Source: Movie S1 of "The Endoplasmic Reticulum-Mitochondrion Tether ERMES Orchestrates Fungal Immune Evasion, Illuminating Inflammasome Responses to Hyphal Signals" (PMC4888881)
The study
The authors infect cultured mouse macrophages with the fungal pathogen Candida albicans and follow the interaction by live-cell imaging. They ask whether ERMES, a fungal complex tethering the endoplasmic reticulum to mitochondria, matters for this interaction, using a strain in which the ERMES gene MMM1 can be switched off.

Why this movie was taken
It is the control for the mmm1 mutant movie. Primary mouse bone marrow-derived macrophages were infected with the complemented strain (mmm1+MMM1) at 6 Candida cells per macrophage, in medium with added methionine and cysteine (the repressing condition also used for the mutant). Non-phagocytosed fungi were washed off after 1 h, before imaging. Single panel: transmitted light in grey with red fluorescence overlaid. Red is most likely a membrane-impermeant DNA dye marking dead macrophages (DRAQ7 is named for the paper's other live-cell assay; the dye is not stated for this movie). The printed clock runs from 0.00 to 24.00, taken to be hours; 97 frames, so about 15 min apart. No scale bar.

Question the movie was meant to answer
What happens to the macrophages and to the fungus over the course of the infection, and when?

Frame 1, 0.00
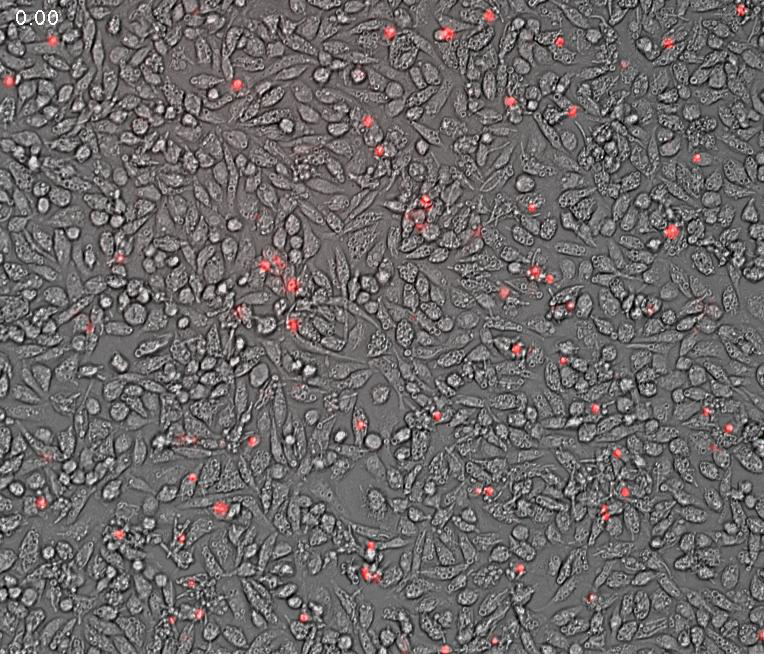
Bone marrow-derived macrophages form a crowded, adherent layer that has had about an hour to engulf *Candida albicans*. From other work, macrophages recognise fungal wall mannans and β-glucans through receptors such as Dectin-1, and enclose the yeast in phagosomes that acidify and attack it. *Candida* answers by switching from yeast to hyphal growth, which stretches and can rupture the phagosome. It can kill its host by triggering inflammasome-driven pyroptosis, and later by hyphal damage and by using up glucose. This strain carries a restored MMM1, so its ER–mitochondria tethers should stay intact in methionine and cysteine. The movie therefore sets the normal course against which loss of ERMES can be judged.

At the start, the macrophages are mostly alive: the great majority exclude the death dye and remain spread, spindle-shaped or oval, with granular, vesicle-filled cytoplasm. Some of those inclusions are probably phagosomes holding yeast, though yeast and ordinary vacuoles cannot be told apart at this scale. A few dozen scattered cells or remnants already take up the dye, perhaps from culture handling or very early infection damage. Rounded cells and clumps occur too, a few with thin projections that could be young hyphae or macrophage processes. No hyphal network has yet formed, so the fungus is still largely contained.

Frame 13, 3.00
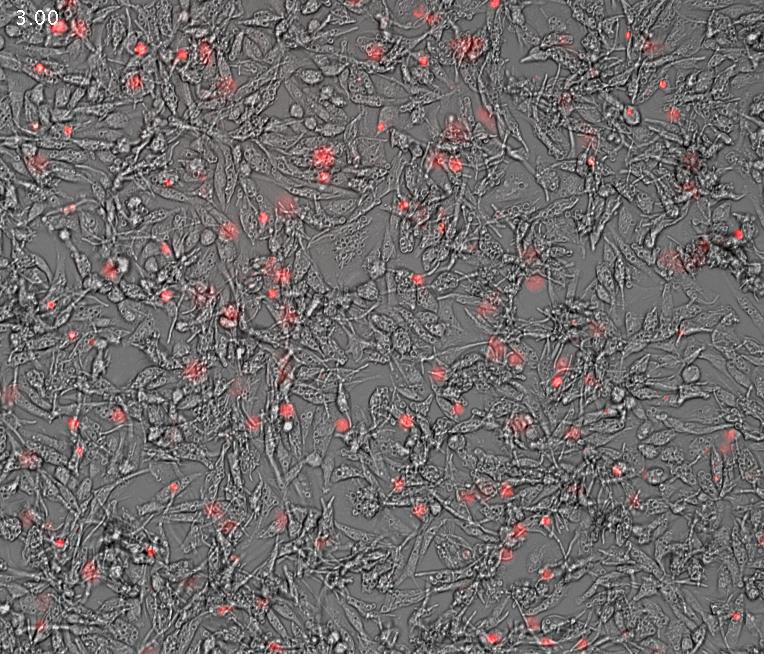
*Candida* is now filamenting, and its hyphae are stretching and probably piercing the macrophages that hold it. Short projections appear by about 1 h, and from 1.5–2 h stiff, straight filaments extend past cell edges across much of the layer. Because free fungi were washed off, most of these hyphae probably began inside macrophages, although adherent fungi left outside cannot be excluded.

Most macrophages survive this first stage. They still exclude the dye, and many rounded cells have become flatter or elongated, so they are still actively remodelling. Macrophages and hyphae gather into tangled clumps and leave more bare substrate between them, perhaps because macrophages migrate toward the fungus or are pulled along it.

A first, limited phase of death accompanies hyphal emergence and has already stalled. Dye-positive cells rise from about 70 at the start to about 125 by 2 h, then stay near that number to 3 h. Many lie among hyphae, which fits fungus-induced killing, with pyroptosis a likely contributor. However, some dye-positive cells lie apart from obvious filaments, and dye entry alone cannot separate pyroptosis from mechanical rupture.

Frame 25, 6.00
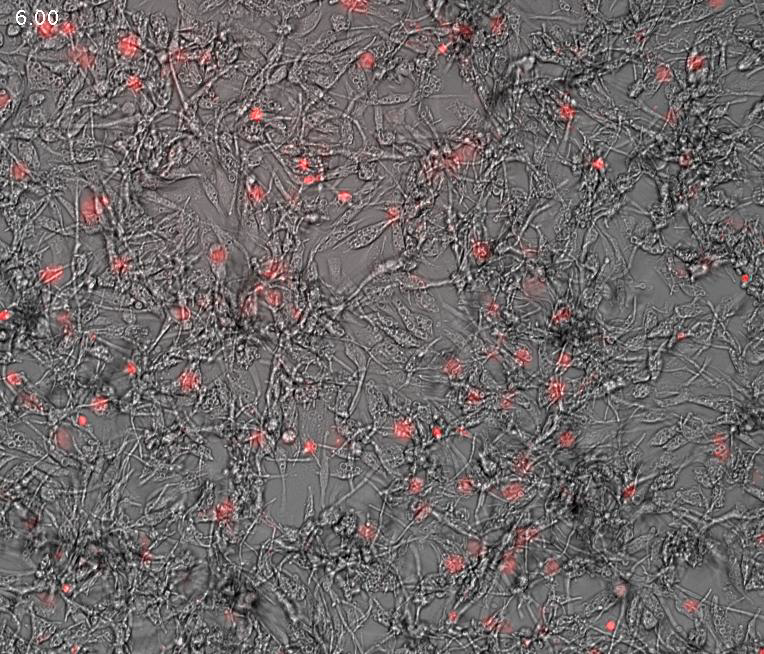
*Candida* has now largely escaped confinement, turning from scattered filaments into an interconnected hyphal mesh. Hyphae lengthen steadily, cross the gaps between macrophages, and from about 4.5 h knit into dense tangles, parts of which blur out of focus, so they are probably also growing upward. Polarised tip extension can continue after a hypha breaches its host, now with access to nutrients in the medium.

Macrophage death does not keep pace. Visible dye-positive cells slip from about 125 to about 105: some cells newly admit the dye, but slightly more are lost from view. Nuclei that admit dye start compact and spread to roughly twice their area within two to three hours while dimming, perhaps as their chromatin disperses or as hyphae lift the corpses out of focus. Many macrophages still exclude the dye and remain vesicle-filled and spread, even with hyphae running across or through them. Hyphal escape is therefore not immediately lethal, which weakens simple mechanical rupture as the main cause of death. In other work, inflammasome-driven pyroptosis accounts for about half of this early phase, and a separate, later phase follows when the growing fungus starves macrophages of glucose (PMC7433900).

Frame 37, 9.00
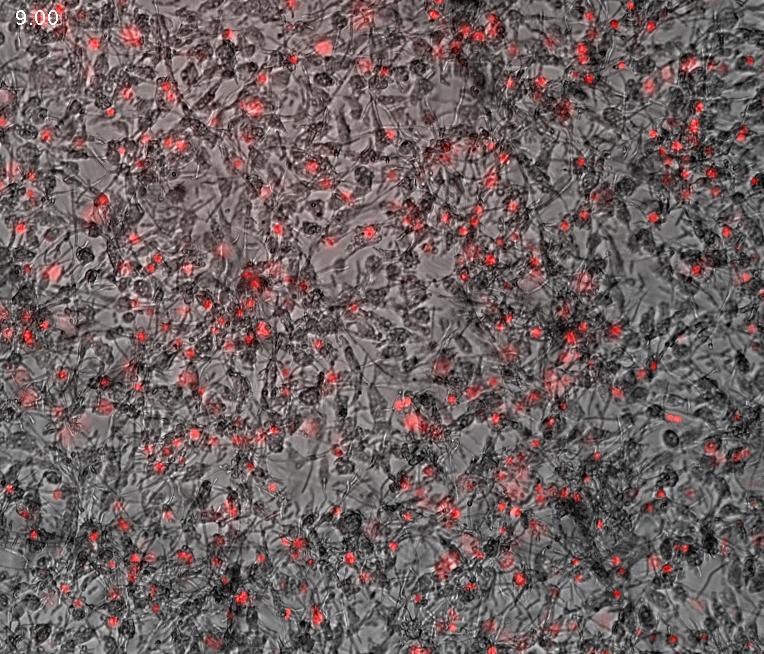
A second, faster phase of macrophage death has begun. Dye-positive cells stay near their earlier level until about 7 h, reach about 165 by 8 h, then climb to nearly 350 by 9 h, more than three times the 6 h number, in every part of the layer. Before many of them admit dye, macrophages lose their spindle shapes and contract into compact, rounded bodies, so loss of adhesion and shape probably precedes membrane failure. The focus shifts just after 6 h, which darkens cells and blurs the fungus, but rounding continues afterwards at steady focus.

*Candida* is also changing. From about 8 h, short rod-like or oval bodies appear in gaps that were bare, and some shift or turn from frame to frame, so they are loose rather than parts of fixed hyphae. They are probably detached fungal cells such as lateral yeast, which mature hyphae are known to release.

Newly stained nuclei are small and bright, but nuclei that stained in the first hours also began that way and spread later, so their compactness does not by itself indicate a different death route. Such widespread, near-synchronous failure hours after hyphal escape, just as fungal cells multiply in the gaps, points to a shared stress. Fungal consumption of glucose is the likeliest, since glucose starvation drives the rapid second phase in other work (PMC7433900). Candidalysin or accumulated hyphal damage could also contribute. Many rounded macrophages still exclude dye.

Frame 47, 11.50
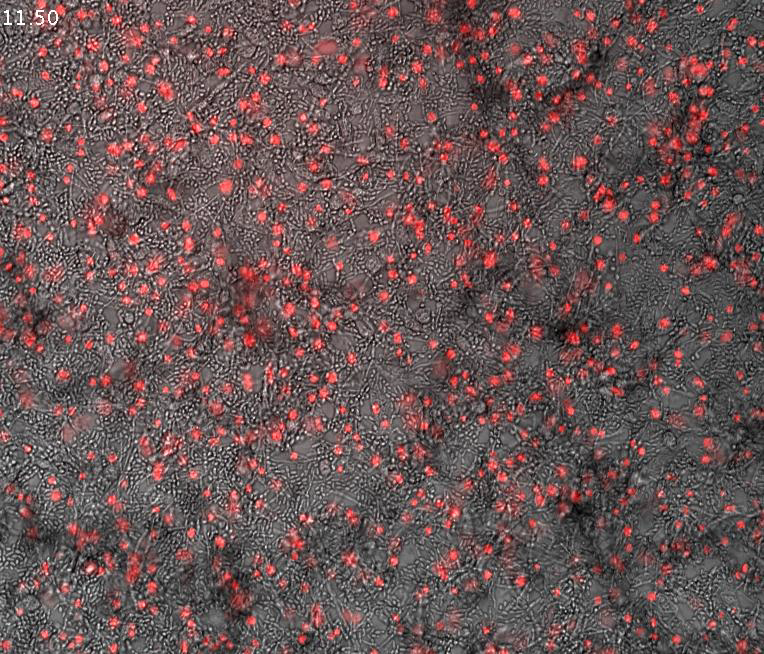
The second death phase carries on until most of the macrophage layer is lost, while *Candida* takes over the space between the cells. Dye-positive nuclei climb steadily from about 350 at 9 h to about 575 at 10.25 and 715 at 11.5, in all regions. The rate is highest up to about 10.5 and has roughly halved by 11–11.5, suggesting that the supply of living macrophages is running low. An abrupt focus change between 10.25 and 10.5 sharpens nuclei but adds no step to this rise. Few spread, dye-excluding macrophages can still be recognised, although this focal plane may hide some.

The new plane resolves a dense carpet of small oval bodies around the dead nuclei, many in rows alongside hyphae. Their uniform size and arrangement mark them as *Candida* yeast, many probably lateral buds from hyphae, rather than macrophage debris. The carpet did not arise when the focus changed: the loose bodies seen by 9 h multiplied through the gaps until 10.25. Yeast therefore proliferate during the mass death, not only after it. Such a fast-growing fungal biomass fits the earlier suggestion of glucose depletion, but glucose itself is not measured here.

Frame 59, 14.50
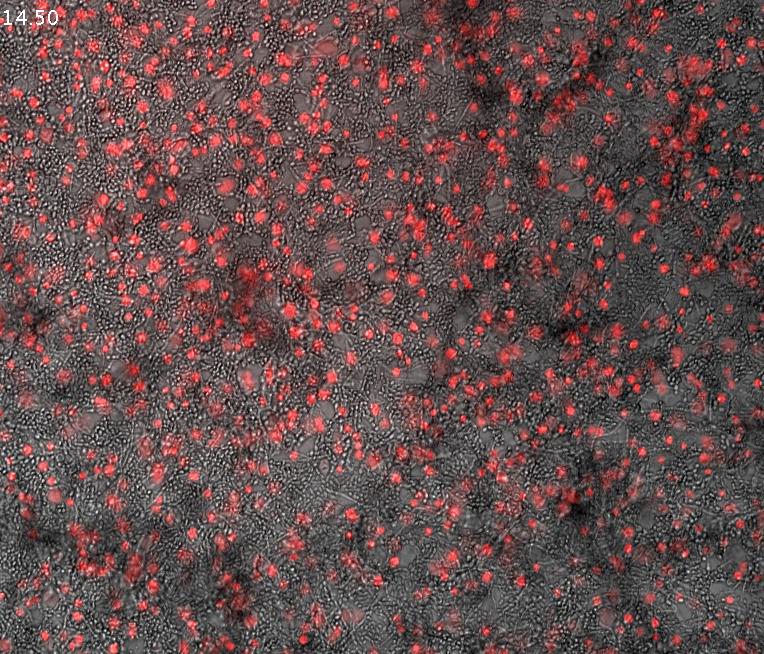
The macrophage population is nearly spent, and the change now comes mainly from *Candida*. Dye-positive nuclei increase by about 15% over these three hours, from roughly 715 to 820, with most of that rise before 13.0, and nearly all of those present at 11.5 can be followed in the same places to 14.5. The second death phase has therefore tailed off, probably because few living macrophages remain rather than because the stress has eased; I cannot identify clear spread survivors. Most dead nuclei neither disperse nor drift, so the corpses are probably held by the substrate and the surrounding fungal mesh.

Meanwhile, the oval yeast cells gradually become more numerous and tightly packed, filling spaces where individual hyphae were still traceable. Light passing through the whole layer falls by more than a tenth, which also fits a thickening fungal mass. Most of the yeast exclude the dye, so the fungus appears largely intact. In other work, yeast bud from the rear compartments of mature hyphae (PMC8139900), with nutrients released by dead macrophages perhaps helping here.

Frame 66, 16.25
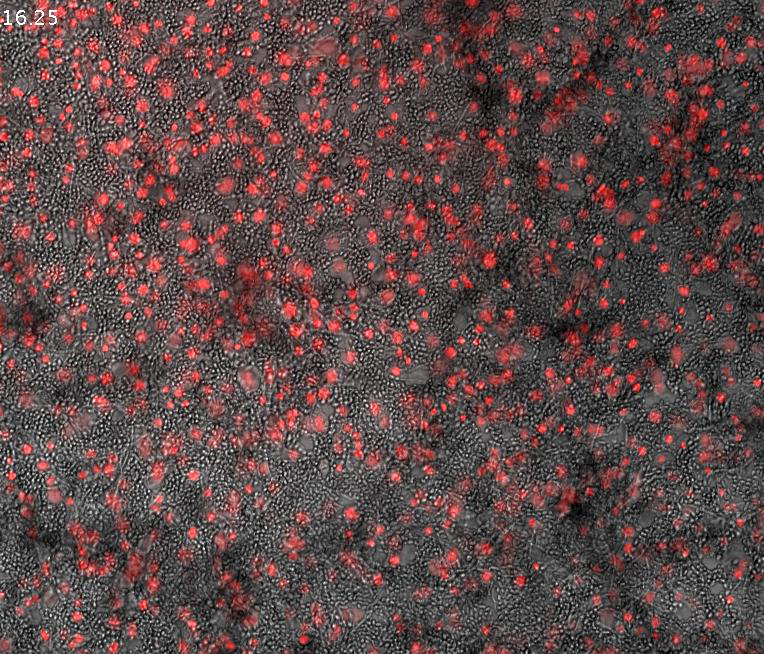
*Candida* continues to multiply among the dead macrophages, while the macrophages themselves show almost no further change. Small oval fungal bodies pack more tightly throughout this interval, and many of the smooth patches between them, probably bare substrate or flattened macrophage remains, shrink or fill in. Filling from the edges, without obvious drift of the surrounding corpses, fits local budding better than cells settling from above, though some settling cannot be excluded. Fewer individual hyphae can be traced, probably because yeast cover them rather than because hyphae are lost.

Dye-positive nuclei stay in place with no clear new wave of death, supporting the view that few living macrophages remained by 14.5. Some nuclei become dimmer or more mottled, perhaps through slow DNA breakdown, although overlying yeast could also scatter their signal. The fungal bodies still mostly exclude the dye. Continued growth means that, even if glucose has run low, *Candida* still has usable nutrients; in other work it readily switches to amino acids and other carbon sources.

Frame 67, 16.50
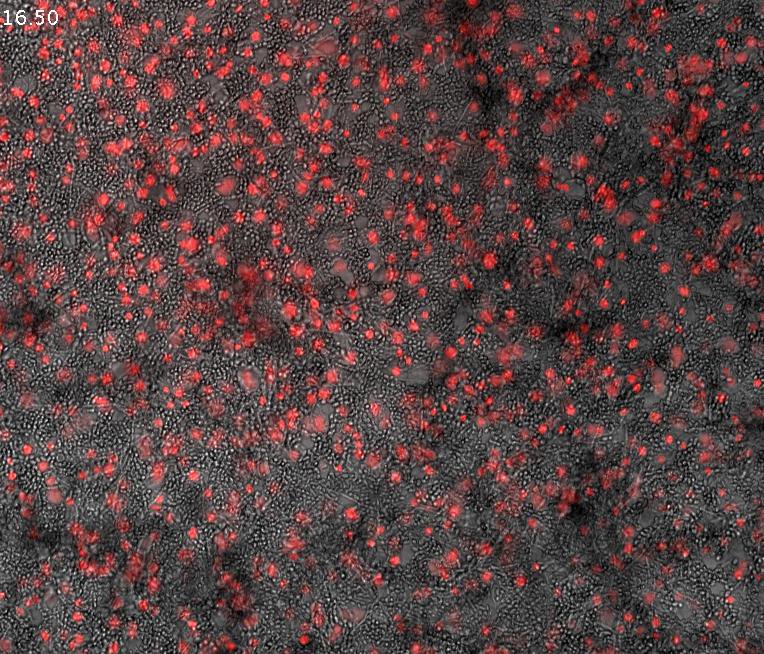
The infected culture shows no clear biological change over these 15 minutes. Nearly every dye-positive macrophage nucleus can be matched to the same place, with a similar size and brightness, and no new group of cells admits the dye. This supports the earlier reading that killing has run its course, and that the corpses are held in place by the substrate and the fungal mass around them.

*Candida* yeast or lateral buds still form the same tight carpet, mostly excluding the dye, and the smooth patches between them persist almost unaltered. Growth has not necessarily stopped: in rich medium *Candida* typically needs an hour or more to double, so a quarter of an hour would add few cells to so dense a layer. The fungal bodies look darker because the transmitted light drops by about 8% across the whole field, which is an illumination change rather than one in their walls or contents.

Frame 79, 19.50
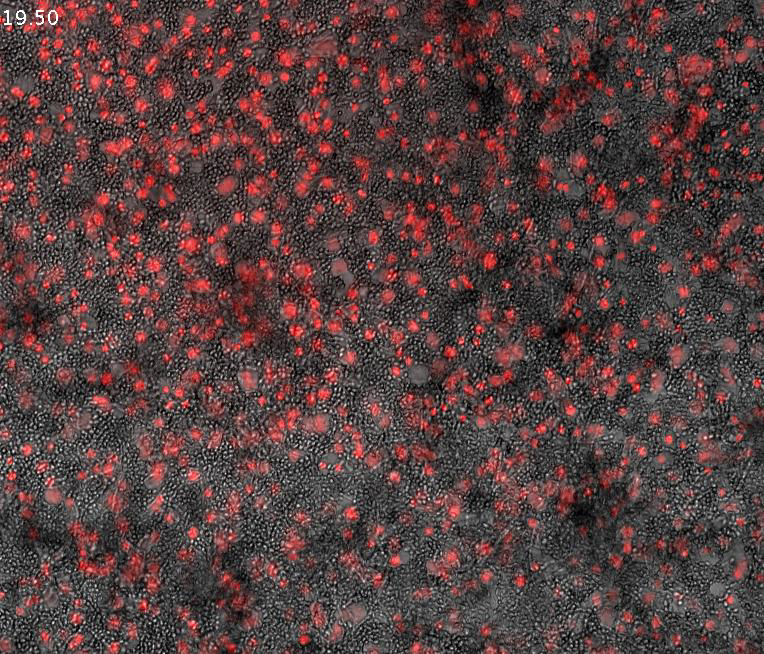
*Candida* keeps filling the remaining space, but the change in this plane over three hours is gradual and modest, so spread along the surface is probably slowing through crowding or nutrient limits. Oval fungal bodies pack into a more continuous carpet and cover more of the fine hyphal texture. Light passing through the layer still falls by roughly a tenth, unevenly, so the fungus is probably still thickening out of focus.

Several smooth patches shrink or become rounder, and a few persist as sharply bounded, rounded bodies that yeast surround but do not enter. That makes bare substrate, suggested earlier, less likely for these; they are probably swollen macrophage remnants or membrane blebs, and at least one is faintly filled with the death dye, as a dead macrophage would be.

The dead macrophages stay in place, with no new wave of dye entry. Some nuclei look fainter or more broken up, which fits slow DNA decay or scattering by overlying yeast, while many compact ones stay bright. Most fungal bodies still exclude the dye, so there is no sign of widespread fungal death.

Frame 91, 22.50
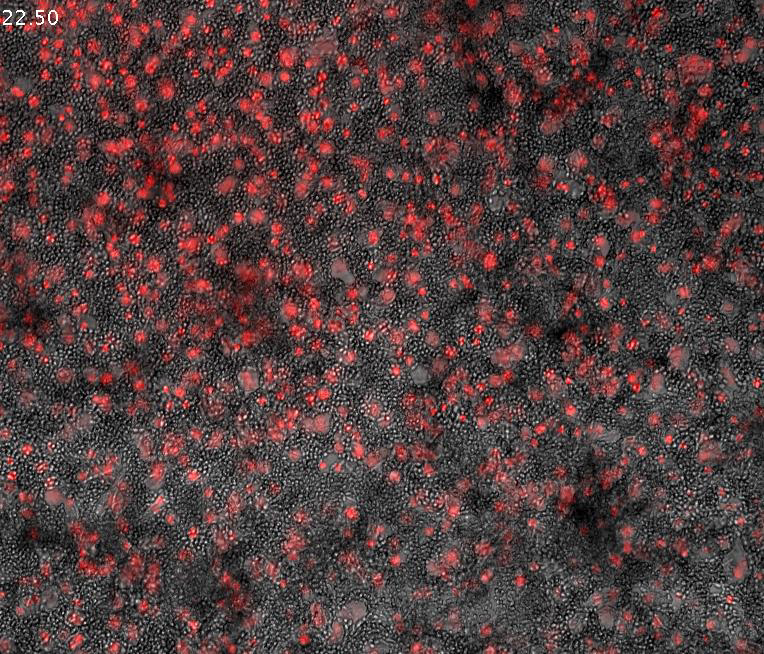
*Candida* has almost saturated this plane and has probably nearly stopped gaining mass overall. The oval bodies already touch nearly everywhere, the carpet barely changes in three hours, and light passing through the whole layer falls by only about 3%, compared with more than a tenth between 11.5 and 14.5. Exhausted nutrients or crowding could explain the halt.

A blurred dark patch appears among the dead macrophages between 19.5 and 20.0 and then persists, and a few older ones become denser. These are probably fungal clumps above the focal plane blocking light. The patch reaches most of its depth within about half an hour, which fits a clump drifting or settling into place better than growth on the spot.

The dead macrophages stay fixed, with no new wave of dye entry. Many nuclei slowly become fainter or more mottled while others stay compact and bright, which fits uneven DNA breakdown, though overlying yeast or dye bleaching could contribute. Several smooth, rounded bodies also persist without yeast entering them, as expected for macrophage remnants. Most fungal bodies still exclude the dye, so crowding has not caused widespread fungal death.

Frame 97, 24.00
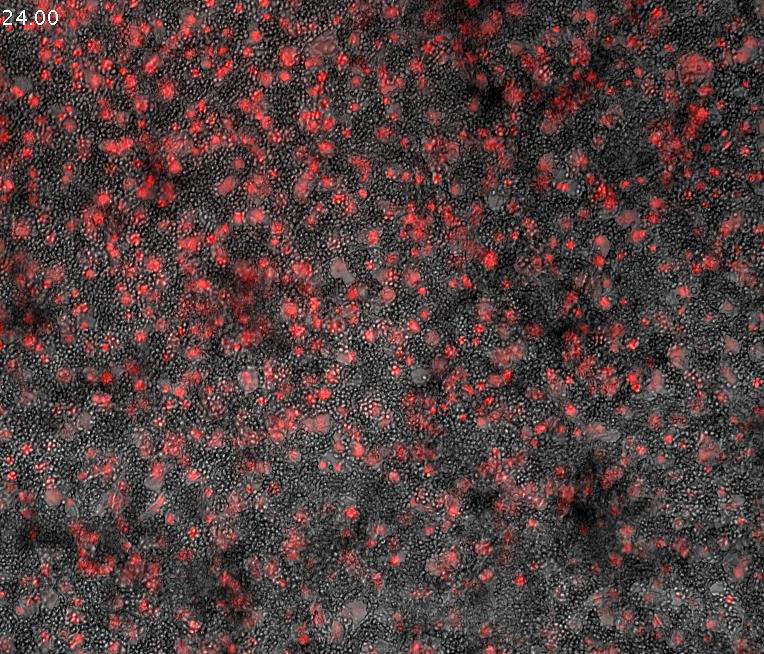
The infected culture ends in a near-steady state, with *Candida* holding the whole surface and the macrophages dead in place. Over these 90 minutes almost every dye-positive nucleus keeps its position and approximate brightness, and no further group of cells admits the dye. The yeast carpet is already packed and barely changes, and the light it blocks stays level. A small new blurred dark patch appears within a single 15-minute step at 23.0 and persists, so it is probably a fungal clump that drifted or settled above the focal plane rather than one that grew there. Most fungal bodies still exclude the dye.

This control therefore shows hyphal escape from about 1.5–2 h, a modest rise in macrophage death that ends by about 2–2.5 h, a plateau until about 7 h, then widespread killing that is fastest around 8.5–10.5 h and levels off by about 13–14.5 h. Yeast begin to fill the gaps at about 8 h, during that killing, and overgrow the layer afterwards. The delay between escape and mass death remains the best evidence here for two killing phases. Pyroptosis and glucose depletion are likely causes from other work, but this movie measures neither.

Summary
*Candida albicans* turns a mostly living macrophage layer into a fungal carpet within a day. At 0.00 most macrophages exclude the death dye and probably hold engulfed yeast. From about 1.5–2 h hyphae extend beyond macrophage edges, and by 6 h they form a mesh. Dye-positive macrophages rise from about 70 to 125 by 2 h, then stay level or fall slightly until about 7 h, so many macrophages survive hyphal escape. From 8 h macrophages round up and death sweeps the layer, passing 340 dye-positive cells at 9 h and 700 at 11.5 h, and levelling off near 820 by 13–14.5 h. Loose oval fungal cells, probably yeast or lateral buds, enter the gaps from about 8 h, during this wave, pack tightly by 19.5 h and change little by 24 h, while the dead macrophages stay in place.

In other work, about half of early killing is pyroptotic, and the rapid later phase follows glucose depletion by the growing fungus (PMC7433900). The sequence here fits that model, but the movie measures neither process.

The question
The movie answers what happens, and roughly when, clearly for this control, but explains why only partly. Frames from 1.5–3 h show hyphal escape and modest early death, 2–7 h a plateau, 8–11.5 h mass death with yeast filling the gaps, and 11.5–24 h fungal overgrowth. The frames at 0.00, 9.00 and 14.50 show the main transition.

Focus shifts just after 6 h and between 10.25 and 10.5 change how the fungus looks, but the death curve runs smoothly through both. Engulfment precedes imaging, and individual phagosomes are not resolved. In the companion mmm1 mutant movie (Movie S2), hyphae form, but dye-positive cells stay below about 80 until 20 h and reach only about 100 by 24 h, no yeast carpet appears, and spread macrophages survive. Loss of Mmm1 is thus associated with both weaker fungal overgrowth and the absence of mass death, which supports a link between the two. Each strain is seen in one field, fungal loads may differ, and there are no uninfected macrophages.

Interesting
1. *Candida* begins oval, yeast-like growth at about 8 h, as the second death wave starts rather than after it. Falling nutrients, crowding or quorum signals could trigger lateral budding, and the same fall in glucose could kill the macrophages. I am confident of the timing, less of the origin, since these cells were out of focus until 10.5. Fluorescent hyphal and yeast reporters, imaged through depth, with glucose measured alongside, would test this.

2. Dead nuclei start equally compact in both phases, but then differ: early ones spread to about twice their area within two to three hours, whereas those stained after 10 h hardly spread in six. Chromatin may be handled differently in the two deaths. Confidence is low, because the focal plane differs and hyphae move and lift the early corpses. Single-cell tracking with caspase-1 and caspase-3 reporters, gasdermin D-deficient macrophages and added glucose would help.

3. Smooth, rounded bodies persist to 24.00 without yeast entering them, and at least one holds a faint dye haze. They may be swollen macrophage remnants that keep a barrier after death, but this is tentative. Membrane and cytosol labels in the macrophages would identify them.

